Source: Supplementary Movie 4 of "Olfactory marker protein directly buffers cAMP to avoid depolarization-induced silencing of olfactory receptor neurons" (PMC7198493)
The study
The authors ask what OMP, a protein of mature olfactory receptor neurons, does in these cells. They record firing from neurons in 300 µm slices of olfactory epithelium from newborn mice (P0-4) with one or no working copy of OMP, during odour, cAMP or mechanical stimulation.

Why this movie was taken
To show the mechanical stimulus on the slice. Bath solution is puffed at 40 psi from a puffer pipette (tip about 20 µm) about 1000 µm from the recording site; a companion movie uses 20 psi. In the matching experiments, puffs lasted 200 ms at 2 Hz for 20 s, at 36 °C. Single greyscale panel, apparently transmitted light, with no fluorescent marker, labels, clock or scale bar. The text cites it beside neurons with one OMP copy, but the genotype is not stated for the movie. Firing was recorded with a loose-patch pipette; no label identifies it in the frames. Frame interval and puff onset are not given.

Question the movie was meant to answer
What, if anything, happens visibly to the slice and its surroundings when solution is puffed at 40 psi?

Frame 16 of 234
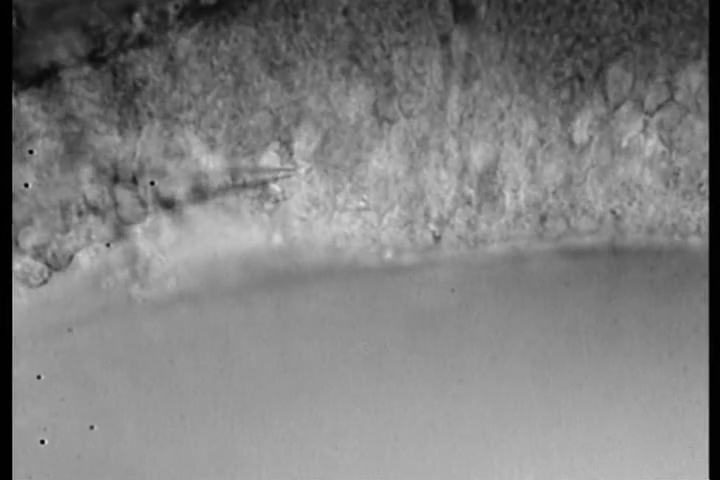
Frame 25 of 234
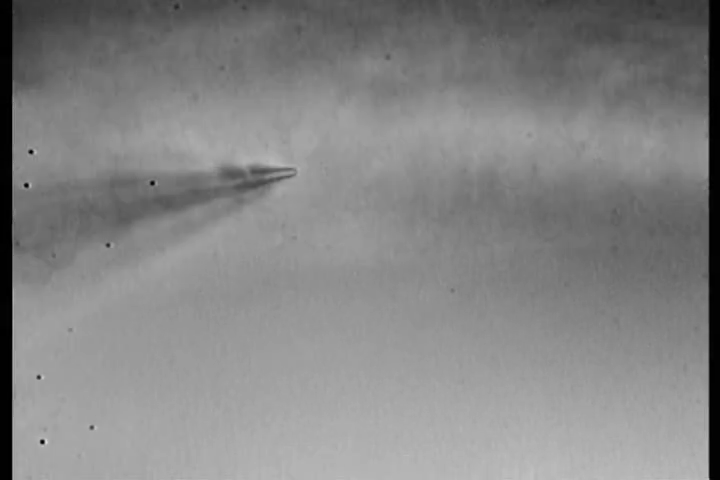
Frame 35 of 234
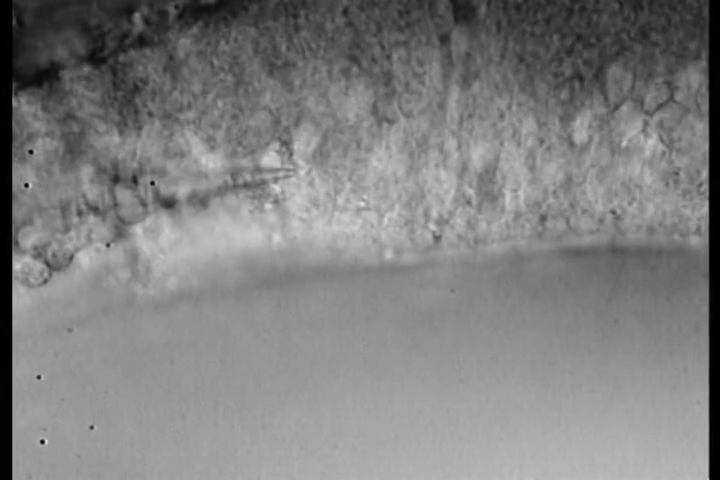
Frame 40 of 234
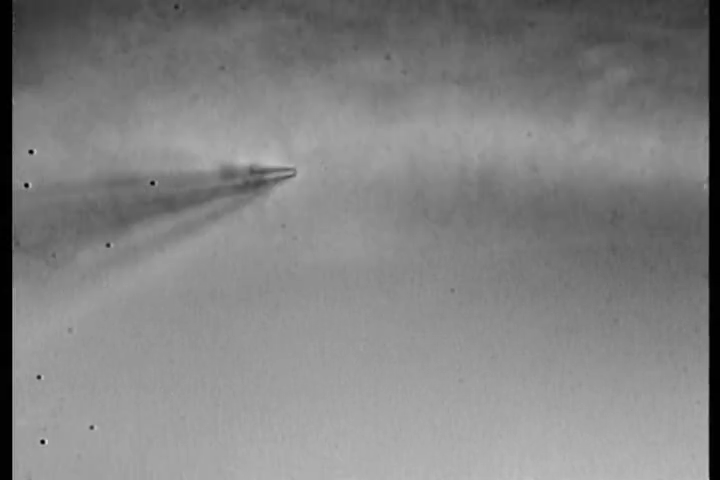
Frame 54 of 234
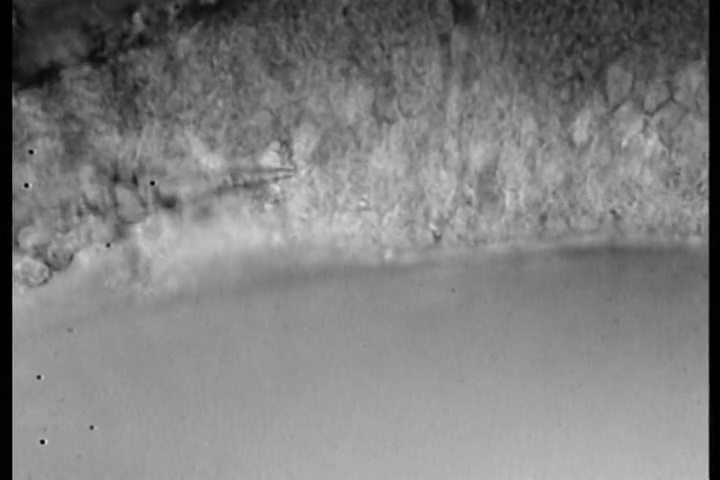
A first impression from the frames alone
A cell-sized body appears at puff one, is ratcheted outward by later puffs, then is drawn partway back. Seen: a dark round body absent at frame 8 lies against the shaft at frame 14. It steps toward the bath after puffs two to five, is outermost near frames 74 and 92, then retreats smoothly and stops by about frame 145; the kymograph shows the steps and the curved return. Its look changes from dark blob to crescent, ring, disc and flattened patch. It is not carried off by bath flow. Inference: it is held by an elastic tether such as a stretched process, mucus strand or extruded cell, and it recovers far more slowly than the sheet. It could be a neuron or supporting cell being pulled out of the epithelium.

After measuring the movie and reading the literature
One dislodged body swings out, then creeps back
In one movie of a nasal tissue slice hit by six strong fluid puffs, one cell-sized body came loose beside the electrode, ended up farther out over the first five puffs, and crept about half-way back when puffing stopped instead of drifting off, as if something still held it.

What could not be tested comes first: whether a tether exists, how deep the body lies and what cell it is. There is one body, in one 40 psi movie, over six puffs.

Each puff drives the slice out of focus for about two frames while the recording pipette barely moves. After the first puff a dark round body, absent before, lies against the pipette shaft. With no scale bar, 'cell-sized' is relative to nearby rounded cells. Its furthest position grows after puffs two to five, from y 193 to 201, 219, 230 and 234 px; the sixth adds nothing (232). It already slips back after puffs three, four and five. Left alone after the sixth it returns 14 px, with a time constant near 26 frames, ending about half-way between first and furthest positions. The first reader's path is therefore right.

Two of the details are not. The body reaches its outer position as the tissue rises back, not during flow, when it swings right and inward; a simple outward pull does not predict that. And its return is slower than refocusing but not clearly slower than the sheet's sideways creep, whose half-recovery is 12-13 frames on one side and about 30 on the other, against 18 for the body.

Is it held? Four patches of tissue flanking it move at most 0.3 px in the same direction during the return, though the measure registers their sideways creep of 2-4 px. So the sheet does not carry it back, unless in a very small flap. One free round body in the bath drifts away from the tissue while this one approaches, but 150 px away, where flow may differ. Surviving six puffs also favours attachment. I put this at about 65%. No strand is resolved; a tapered dark extension is ambiguous. A second body flashing into view after 6 of 6 puffs in each movie warns how focus can deceive.

The 20 psi movie lacks the body in all 313 frames, with a detector that finds it when pasted in. The movies' order is unresolved, so this does not establish a pressure threshold.

Fig. 5 and Supplementary Figs 5 and 6 plot firing only, and no passage I read mentions tissue displacement or dislodged cells. The nearest opened paper shows particles recoiling on airway mucus strands. What remains is one well-measured instance of passive return at a torn slice edge: real, ordinary in kind, useful mainly as a caution about the stimulus.

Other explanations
1. Body is part of a small deforming flap. About 15% as distinct from a tether (was 25%). For: margin lower left bulges more with each puff (y 0.2, 0.9, 1.9, 2.2, 3.1 px in the first frames measured, f13-89). Against: flanking patches stay within 0.3 px in y during the return; any flap must be narrower than about 50 px.
2. Pre-existing deeper cell only brought into focus. About 8%. For: a second body at lower left becomes visible after 6 of 6 puffs in each movie and then fades. Against: the tracked body stays visible with the sheet refocused and its centre shifts about 40 px.
3. Free particle in a local eddy or settling. About 8%. Against: survives 6 puffs; the one free body seen goes the other way. Not excluded, because flow beside the tissue was not mapped.
4. Debris held by the pipette. About 8%. For: dark beads on the shaft change between puffs; granular patch under the tip after puff 1; body starts at the shaft. Against: tip moves <0.4 px; body ends clear of the shaft; it is not seen when only the pipette is in focus.
5. Active cell movement. <2%.
6. Stage drift or splice: excluded as the main cause, since tip and flanking patches do not follow the path. The percentages are rough and overlap.

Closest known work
Nearest opened: PMC9060506 (passages on recoil): microdisks in cystic fibrosis pig airways move forward, then recoil to near their start, attributed to elastic mucus strands. Same: displaced body pulled back. Differs: airway, cilia-driven, centimetres, abrupt; tether tested by breaking disulfide bonds.
PMC10032539 (opened, passages): Trypanosoma cruzi dragged by flow on membrane nanotubules return near their original position when flow stops. Same: flow displacement and return; tether was imaged there.
PMC8230032 (opened, passages): review of viscoelastic neutrophil tethers, which retract given time.
PMC10482390 (abstract only): Piezo1-driven extrusion in Xenopus; active, different.
Left as new: one instance in a puffed olfactory slice, with no tether shown. My searches for puff-dislodged cells in olfactory or brain slices found no match, which is weak evidence of absence.

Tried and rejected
Sheet drift as cause of the return: rejected. Pure refocusing: rejected for the tracked body, accepted for the lower-left one. Movie order: high-pass similarity gives opposite answers (margin favours 20 psi first, 0.886 against 0.825; tip area favours 40 psi first, 0.637 against 0.592), so unresolved. If 40 psi came first, the body was gone by the 20 psi movie and that absence would say nothing about pressure. My first report said the 20 psi sheet returned to within 0.2 px; measured values are 0.1-0.3 px. It also said sheet creep is at least as slow as the body; left of the body it is faster. Two-exponential sheet fit was degenerate; exponential fits after puff 5 and for f91-100 alone are unconstrained. Dust registration failed in sunk frames, and the lower-left rim's x value of 0 is set by the frame border. The blob score beside the shaft is contaminated (about 9.9 baseline), so the outer zone was used. Automated shape measurement is not used. Frame rate would be 30/s if puffs were at 2 Hz (tau about 0.9 s): inference.

